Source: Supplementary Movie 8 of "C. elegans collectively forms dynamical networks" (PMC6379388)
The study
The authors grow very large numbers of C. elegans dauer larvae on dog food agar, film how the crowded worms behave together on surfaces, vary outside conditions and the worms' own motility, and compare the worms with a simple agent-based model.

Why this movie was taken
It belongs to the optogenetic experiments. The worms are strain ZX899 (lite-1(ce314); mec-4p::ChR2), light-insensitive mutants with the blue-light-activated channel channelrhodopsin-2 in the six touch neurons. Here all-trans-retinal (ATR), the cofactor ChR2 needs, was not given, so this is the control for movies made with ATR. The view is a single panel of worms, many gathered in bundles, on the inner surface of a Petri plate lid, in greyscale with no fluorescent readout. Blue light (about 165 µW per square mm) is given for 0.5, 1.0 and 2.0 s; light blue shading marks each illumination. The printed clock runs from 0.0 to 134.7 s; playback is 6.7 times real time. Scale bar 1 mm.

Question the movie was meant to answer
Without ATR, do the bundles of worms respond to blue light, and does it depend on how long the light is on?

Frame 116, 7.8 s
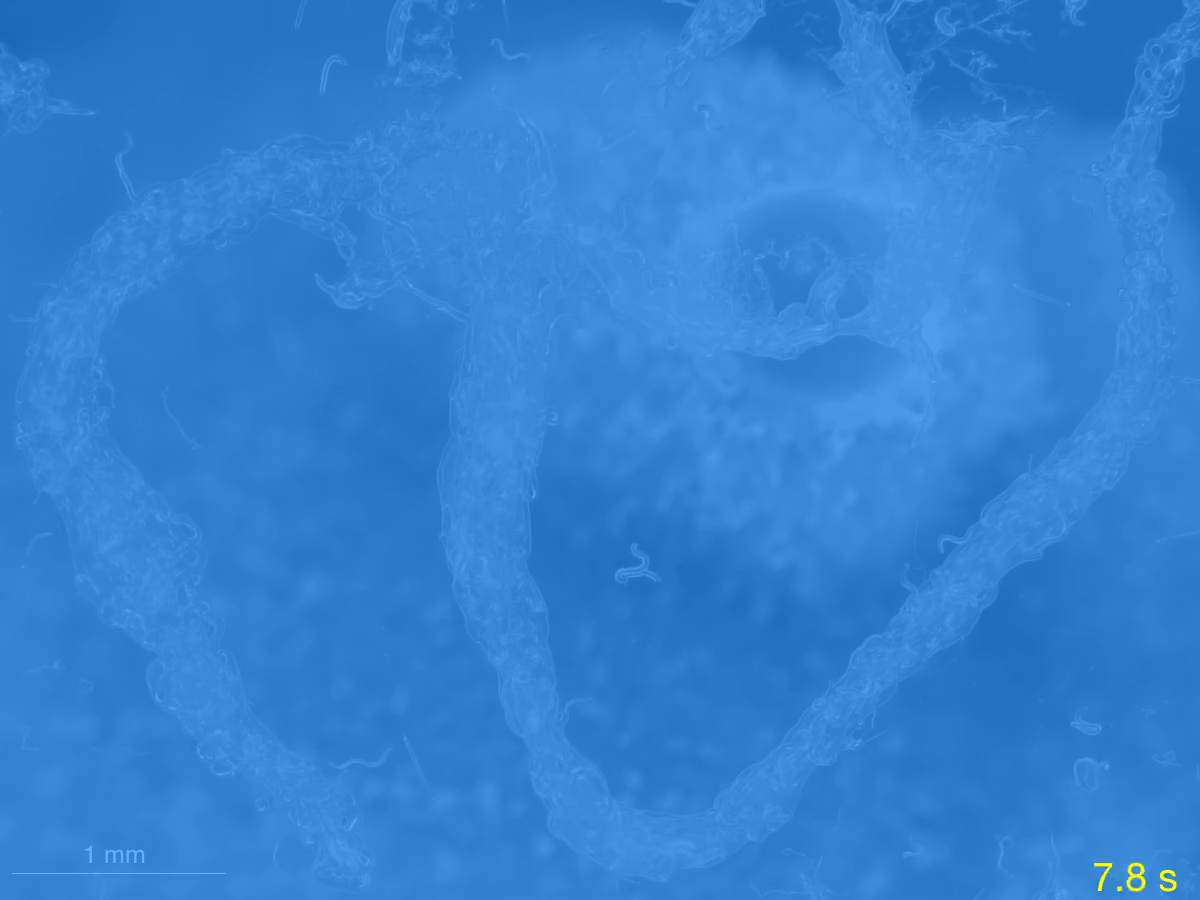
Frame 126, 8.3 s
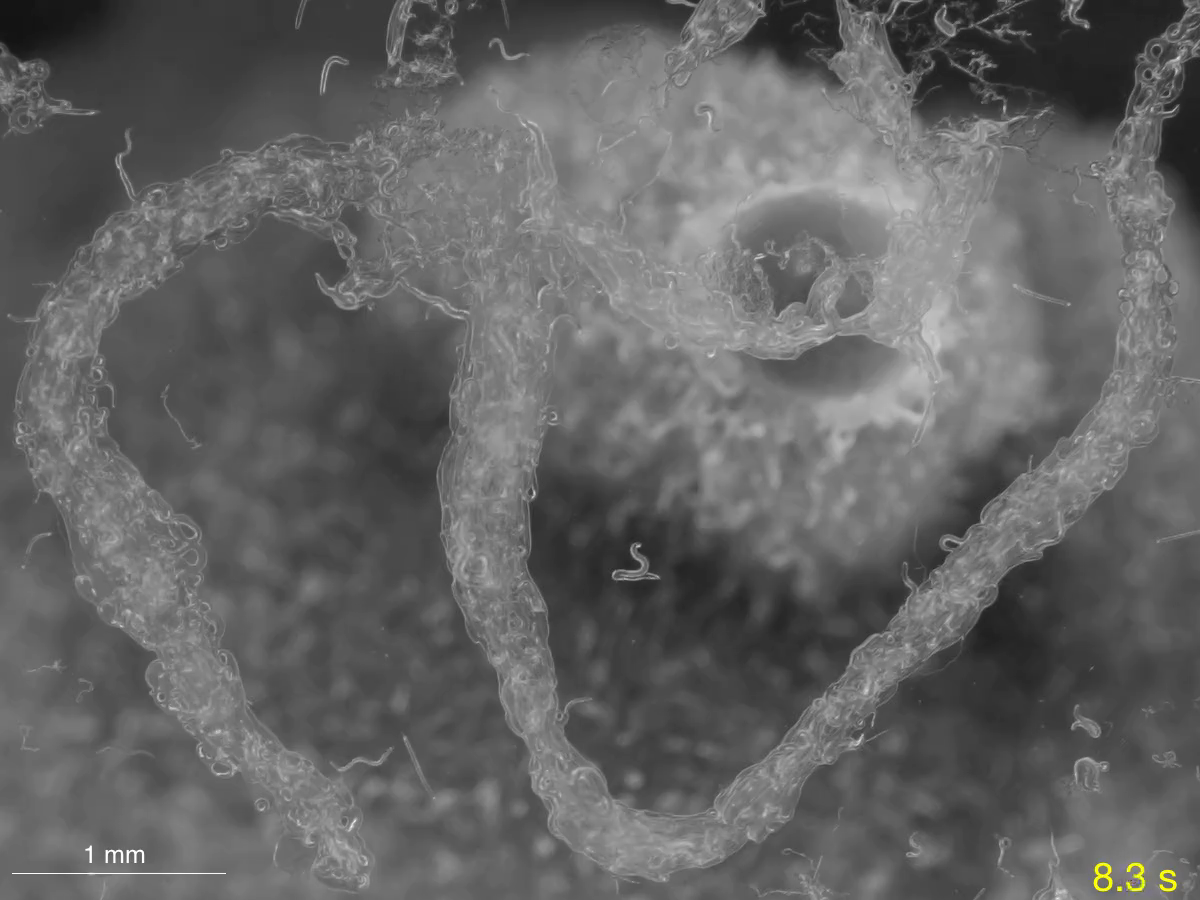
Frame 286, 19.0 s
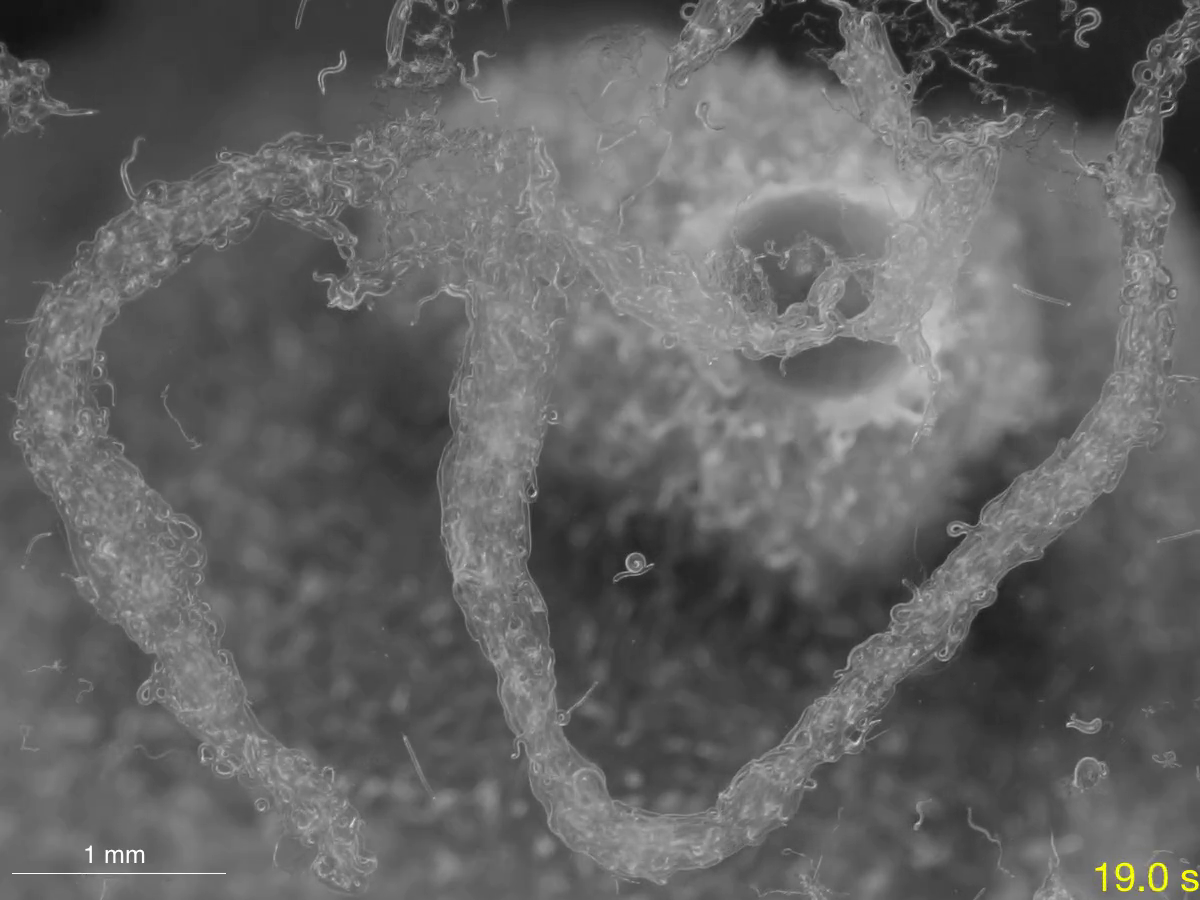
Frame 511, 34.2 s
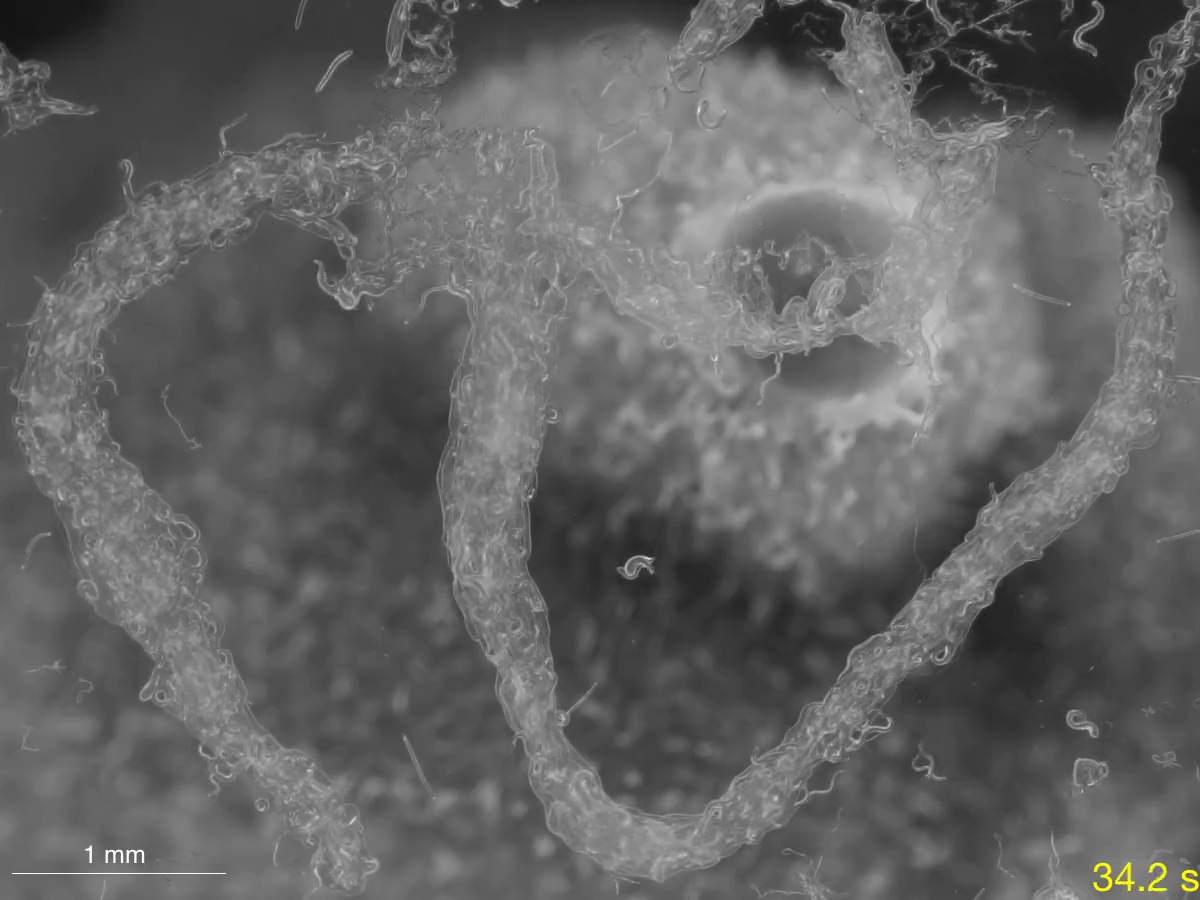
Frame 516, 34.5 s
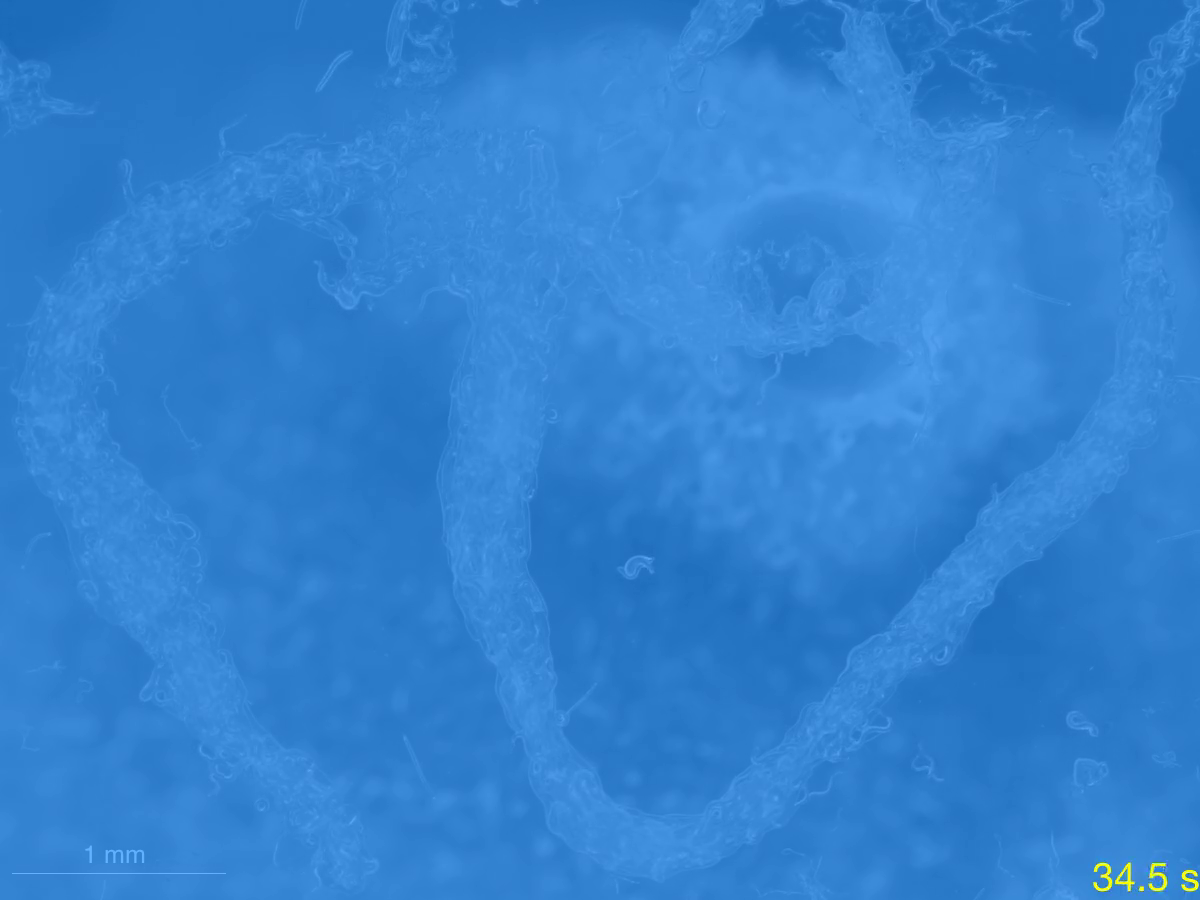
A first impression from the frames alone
Worms without added retinal stir briefly after every light pulse. Seen (measurements in the notes): about 1 s after light-off, movement inside the bundles is about 1.4 to 1.5 times the preceding dark level and fades over seconds, with no dispersal. It follows all three pulses and, in the longest, is already raised in the right-hand bundle while the light is on. Known: ChR2 needs retinal and lite-1 loss removes most blue-light avoidance, so this control should be close to silent. Inference: residual light sensing (for example GUR-3), a trace of working ChR2, slight warming or a switching disturbance reaches the crowd. It matters because part of any motion measured in the ATR movies may not come from ChR2.

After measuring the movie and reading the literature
Retinal-free control worms still stir at blue light
In one control film that was meant to show no reaction, crowded worms without the added light-sensing cofactor moved briefly more around each of three blue flashes, clearly at the second and weakly at the other two, without leaving their bundles.

Channelrhodopsin needs retinal, and lite-1 mutants have lost most of their blue-light avoidance, so bundles of ZX899 worms raised without added retinal should ignore the lamp. The paper says they do. Why they stir cannot be tested here: no ChR2-free strain, gur-3 mutant or dummy shutter was filmed, and this is the only film without retinal.

At the level of bundle shape the paper is right: textured area changes by no more than 3%. At the level of worm movement it is not quite right. Averaged over 127 tiles containing worms, movement just after light-off rises more than in any of 186 sham windows at 3 of 3 pulses. The second pulse is unmistakable. The first and third are modest: by median ratio or fraction of tiles rising, about 3% of shams do as well. By bundle, 8 of 9 comparisons exceed the sham 95th percentile and 6 of 9 the maximum; the left bundle after the shortest pulse does not rise. A blurred measure passes 7 of 9. Isolated or protruding worms pass in 6 of 12 tests, though some visibly uncurl or withdraw. Most of it fades within two to four seconds.

The obvious artefact is the codec. Later keyframes and a brightness step gave no consistent bundle rise. False blue shading, re-encoded, shifted the ratios by at most 0.30; one dark stretch in the right bundle, however, rose 1.68-fold by itself with no light, as much as that bundle did at pulse 1. There is no net image shift in dark pairs. At the two longer pulses motion is already rising in the light, about 0.6-1 s after switch-on, so shutter closing is not the trigger; opening remains possible.

With retinal the same measure gives 3.1-3.6 times baseline just after the light, against 1.6-2.7 without; the movies differ in scale and contrast, so I do not subtract. That collapse needs retinal stands; that there is no response does not.

The simplest reading, inferred, is residual light sensing: lite-1(ce314) worms are reported to speed up slightly and reverse more in brighter blue light, possibly through GUR-3. That makes this a new case of a known kind; dauers, crowding and weak short pulses are what is left as new. Trace ChR2 from food retinoid is a live rival, though worms are short of retinal and their BCMO enzymes did not cleave beta-carotene in vitro. Figs 2, 3 and 4 show no optogenetics.

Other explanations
1. Trace working ChR2 from dietary or maternal retinoid (about 22%). For: every worm carries integrated mec-4p::ChR2; the time course resembles a weak ATR response; dog food may contain vitamin A (general knowledge, not checked). Against: worms are short of endogenous ATR; BCMO-1/2 made no retinal from beta-carotene in vitro.
2. Shutter or lamp disturbance sensed by intact touch neurons (about 15%). For: an electromagnetic shutter was used. Against: no rigid image shift in dark pairs, motion is raised about 1 s into the 2 s pulse, pulse 1 weaker than pulse 2. Shutter opening is not excluded.
3. Slight warming (about 10%). By my estimate well under 1 K for 0.08-0.33 mJ/mm2 on a thin wet layer; untested.
4. Compression or shading artefact (about 4%). The re-encoding used my own encoder settings, not the authors', and shifted ratios by up to 0.30; visible worm movements argue against.
5. Chance (about 4%). Pulse 2 is beyond every sham; pulses 1 and 3 taken alone are reached by about 3% of shams on two of three tile measures.

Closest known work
Nearest, opened: PMC12135013: lite-1(ce314) speeds up 1.2-fold and reverses more in 1 mW/mm2 470 nm light, 'some residual light responsiveness, possibly through GUR-3'. Same: allele, blue light, weak residual response. What is left as new: dauers in bundles, about 0.165 mW/mm2, 0.5-2 s, in the no-ATR control of a ChR2 strain.
Opened: PMC5794093, ChR use limited by insufficient endogenous ATR; PMC8866865, BCMO-1/2 do not cleave beta-carotene in vitro, but it notes retinal detected in intestinal cells; PMC6379388 (source), claims no response.
Not opened: PMC12931922 (abstract), light-induced transcription independent of LITE-1 and GUR-3; PMC9521893 (abstract), GUR-3 and LITE-1 in H2O2 sensing. A search for light and dauer bundles found nothing closer.

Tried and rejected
Keyframe, exposure and shading artefacts as the main cause; rigid shake in dark pairs; shutter closing as the sole trigger. Not supported: clean dose dependence; a response of every isolated worm (6 of 12); a post-light rise in the left bundle at pulse 1. Not claimed: an exact ATR/no-ATR fraction, since scale, contrast and encoding differ. A first re-encoding run printed nothing and one script failed on a syntax error.

